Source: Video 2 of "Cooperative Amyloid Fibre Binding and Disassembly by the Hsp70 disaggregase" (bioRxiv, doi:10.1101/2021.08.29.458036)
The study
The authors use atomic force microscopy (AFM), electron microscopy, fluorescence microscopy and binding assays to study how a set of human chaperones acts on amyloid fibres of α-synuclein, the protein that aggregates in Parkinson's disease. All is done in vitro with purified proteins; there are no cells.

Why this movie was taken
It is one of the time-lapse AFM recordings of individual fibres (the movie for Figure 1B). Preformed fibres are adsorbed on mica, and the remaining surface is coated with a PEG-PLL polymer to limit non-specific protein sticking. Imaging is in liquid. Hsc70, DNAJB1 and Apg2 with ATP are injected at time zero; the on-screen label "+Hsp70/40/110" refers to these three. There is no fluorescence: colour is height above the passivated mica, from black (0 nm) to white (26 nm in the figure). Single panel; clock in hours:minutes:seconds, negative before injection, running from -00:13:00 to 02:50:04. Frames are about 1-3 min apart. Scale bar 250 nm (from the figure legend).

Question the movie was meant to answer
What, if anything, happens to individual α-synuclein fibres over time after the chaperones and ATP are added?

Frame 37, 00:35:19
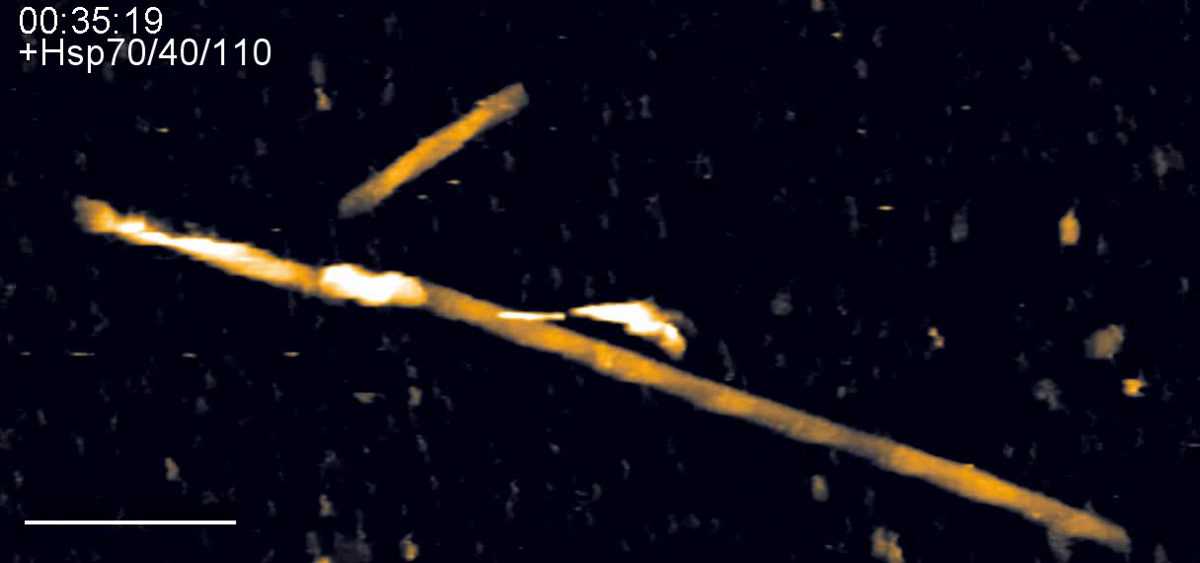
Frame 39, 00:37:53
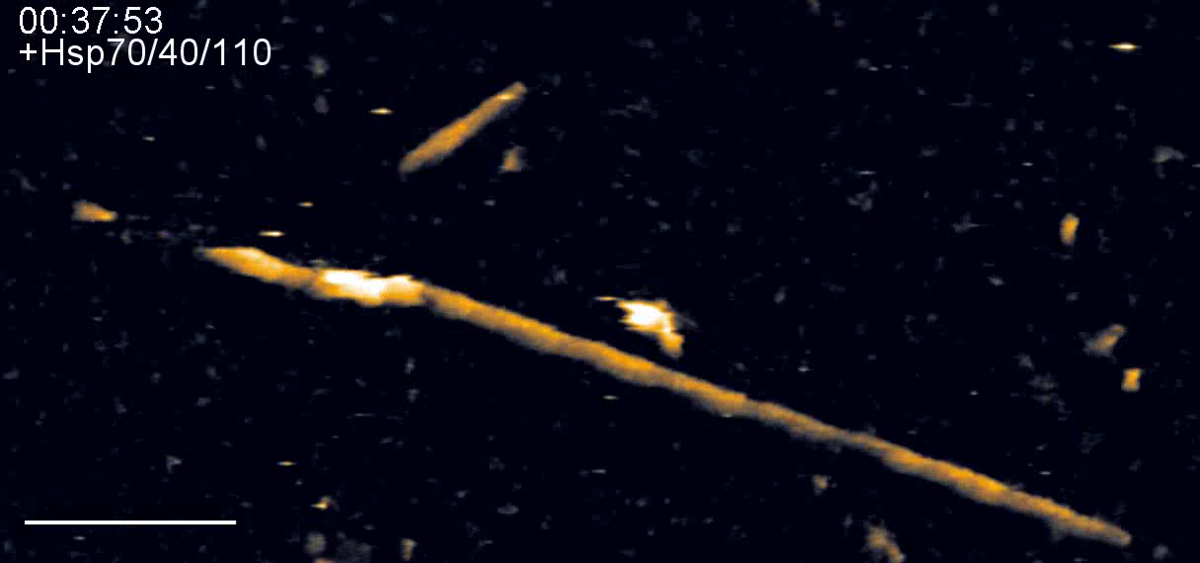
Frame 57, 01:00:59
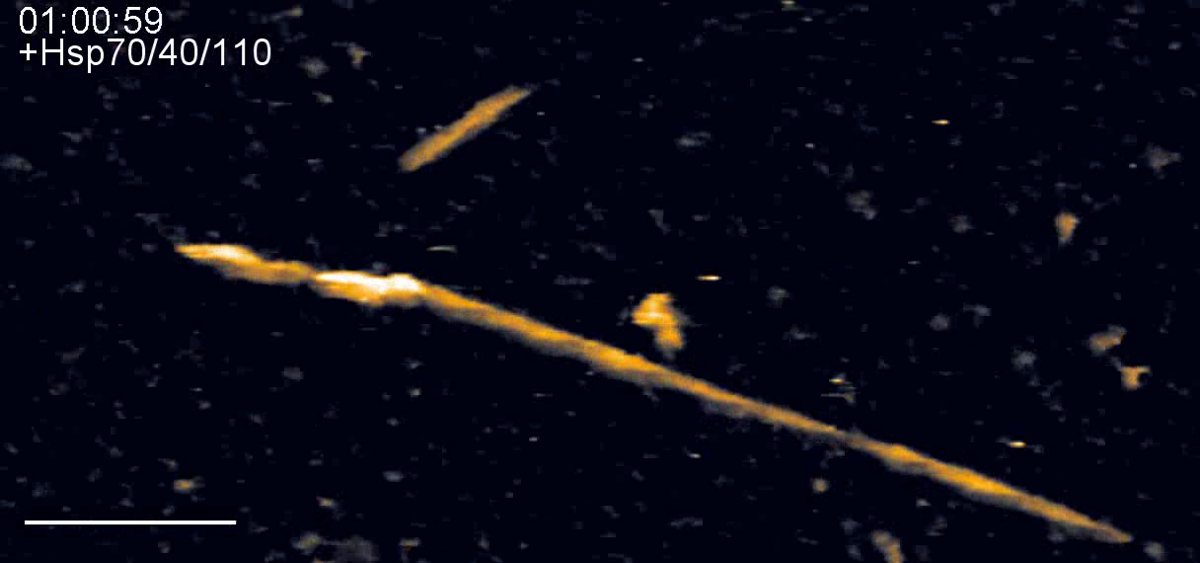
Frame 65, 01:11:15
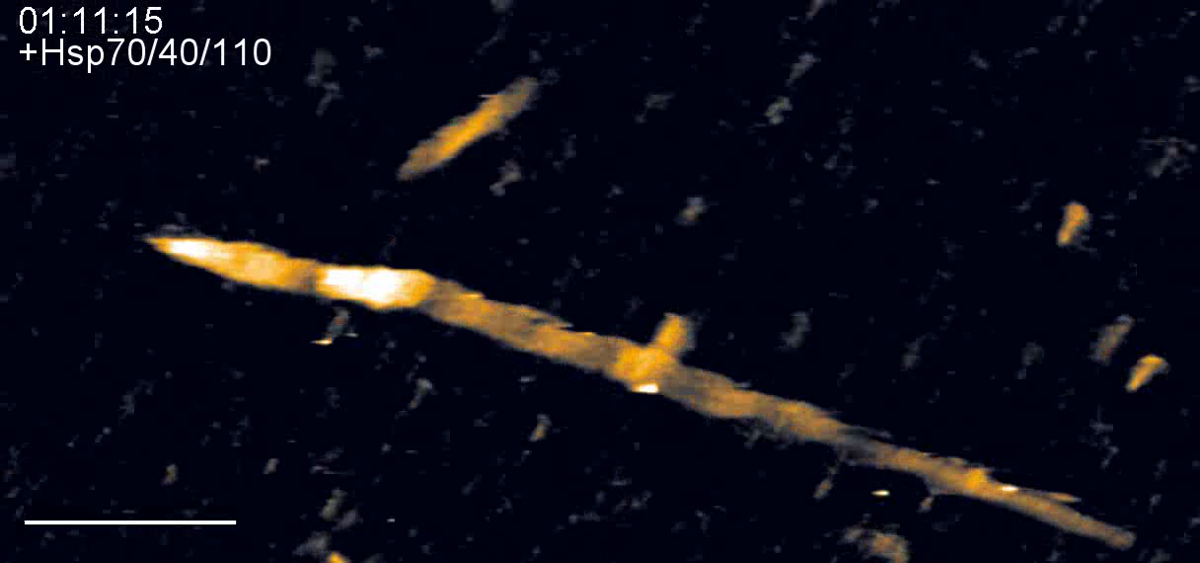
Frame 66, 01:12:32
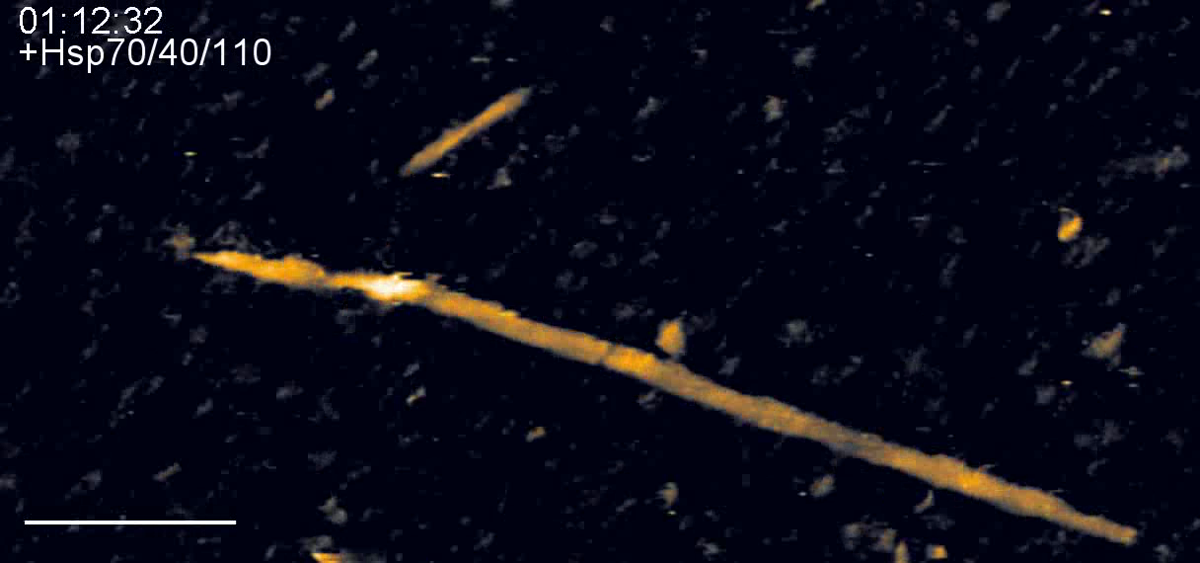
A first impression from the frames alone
Every large loss advances in the same direction, and opposite-facing ends hold for the whole movie. Seen: the long fibre loses length from its stub-side end (00:37:53, 02:01:18), from the far half at the mid-fibre break (01:38:12), and through the far piece just beyond the stump (02:05:09). The short fibre loses its lower end. In each case the remaining end that retreats faces the same way. The opposing broken end made at 01:38:12 stays put for about 70 min in the same chaperones, as does the short fibre's upper end. Known: alpha-synuclein fibrils are polar. Inference: the chaperones may extract productively from only one structural end, so that a break creates one active and one inert end. The newly made internal ends make this stronger than asymmetry of the two original tips. The scan direction is fixed, however, so the tip could impose the same direction, and the two fibres could share an orientation by chance.

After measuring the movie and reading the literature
Chaperones strip amyloid fibres from one end only
In this movie all five large losses from two alpha-synuclein fibres fit removal in one direction along each fibre, while the four opposite-facing ends hold still, but the source paper already reports this, draws arrows for it on this same recording and attributes it to fibre polarity.

The chaperones Hsc70, DNAJB1 and Apg2 with ATP take apart alpha-synuclein fibres in bursts. The first reader saw that the bursts here run one way and that ends facing the other way sit still. That holds, and the paper already says it.

Two tests the claim needs cannot be run on these files: rotating the scan axis, and marking which end is which. With that limit, 5 of 5 large losses on two fibres fit one direction. Two are seen running through intermediate positions: the mid-fibre segment of about 314 nm (frames 85-93) and the left piece, about 193 nm (frames 103-110). The short fibre's loss of about 86 nm is seen over two frames. The other two, at the long fibre's left end and in the far piece, are inferred from what was left behind. Four of four opposite-facing ends hold: among them the left piece's broken end for about 71 min and the stump's right end at 1039 +/- 2.5 nm for about 44 min. Video 1's single fibre agrees.

Several results go the other way. Left-facing ends rest too, the far stump's for about 60 min and the short fibre's for about 130 min, so a quiet end need not be an inert one. A small wedge left at the far tip vanishes with no readable direction. Two losses on separate fibres fall within the same two frames, and all three measured fibres retreat rightwards on screen, as tip drag could produce.

The source answers much of this. It states that depolymerisation went in only one direction in all observed cases, independent of scanning direction, and attributes it to fibre polarity. Figure 1 puts direction arrows on this very recording, and Fig 1C shows two fibres in one field with opposing arrows. In the no-ATP control two fibres look intact after two hours, so scanning is not enough to remove fibre. TIRF shows an Hsc70 difference between ends that grows with Apg2. The published version repeats the claim and later work cites it; a bulk study assumed both ends.

What is seen is the direction of loss on these fibres; polarity as the cause is inferred, at about 80%. What is left as new is only how long the opposite ends held, and that does not show they are inert. The finding is already reported and of low interest.

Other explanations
1. Tip drag or tip-triggered loss sets the direction (about 10%). For: all three measured fibres in two movies retreat rightwards on screen; (a) and (b) coincide in two frames; loose ends smear along the scan line. Against: the two fibres here retreat in opposite senses on the slow axis; the authors' scan-direction statement; opposing arrows in Fig 1C; in the no-ATP control, two fibres look intact after 2 h (Supp. Fig 1 image), so scanning with chaperones is not enough to remove fibre, though this does not test direction.
2. Chance shared orientation, or ends pinned by mica or debris (about 7%). For: two fibres; several left-facing ends also stall. Against: internal ends follow the same rule; the paper's wider set; Supp. Fig 2 finds no link between stops and the helical repeat, which argues only against periodic attachment.
3. Position of chaperone clusters, not end identity, decides the losses (about 3% alone; a likely contributor). For: height rises before loss (paper Fig 2D-E). Against: it gives no direction by itself.

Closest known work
PMC9379549 (opened, passages): published version of this preprint; same movies and same one-direction, scan-independent claim. All that is left as new is the dwell of opposite-facing ends in one movie.
PMC11955550 (opened, passages): same topic; cites unidirectional bursts, unravelling from one end; mechanism left open.
PMC8516981 (opened, passages): bulk data, same chaperones; removal from fibril ends, with one passage assuming both ends at once, which differs.
PMC12623964 (opened by word search, no match for polarity words): polymorph dependence.
PMC6092118 (not opened; abstract in search): the fibril is structurally polar.

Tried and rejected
Tip drag: not excludable on the fast axis from these files. Drift: held ends vary by about 2.5-13 nm. The first fit of the stump's right end caught debris; redone. The apparent move of Video 1's right end from 1139 to 1092 px in a check was the neighbour's signal, not the fibre. Leftward 'regrowth' of left and lower ends in frames 61-91 (long fibre about 98 to 70 px; short about 77 to 62 px) runs against retreat, but the imaged width grows from about 16 to 28 px, so I read it as tip broadening or coating, not proven. Repeated frames: none exact.

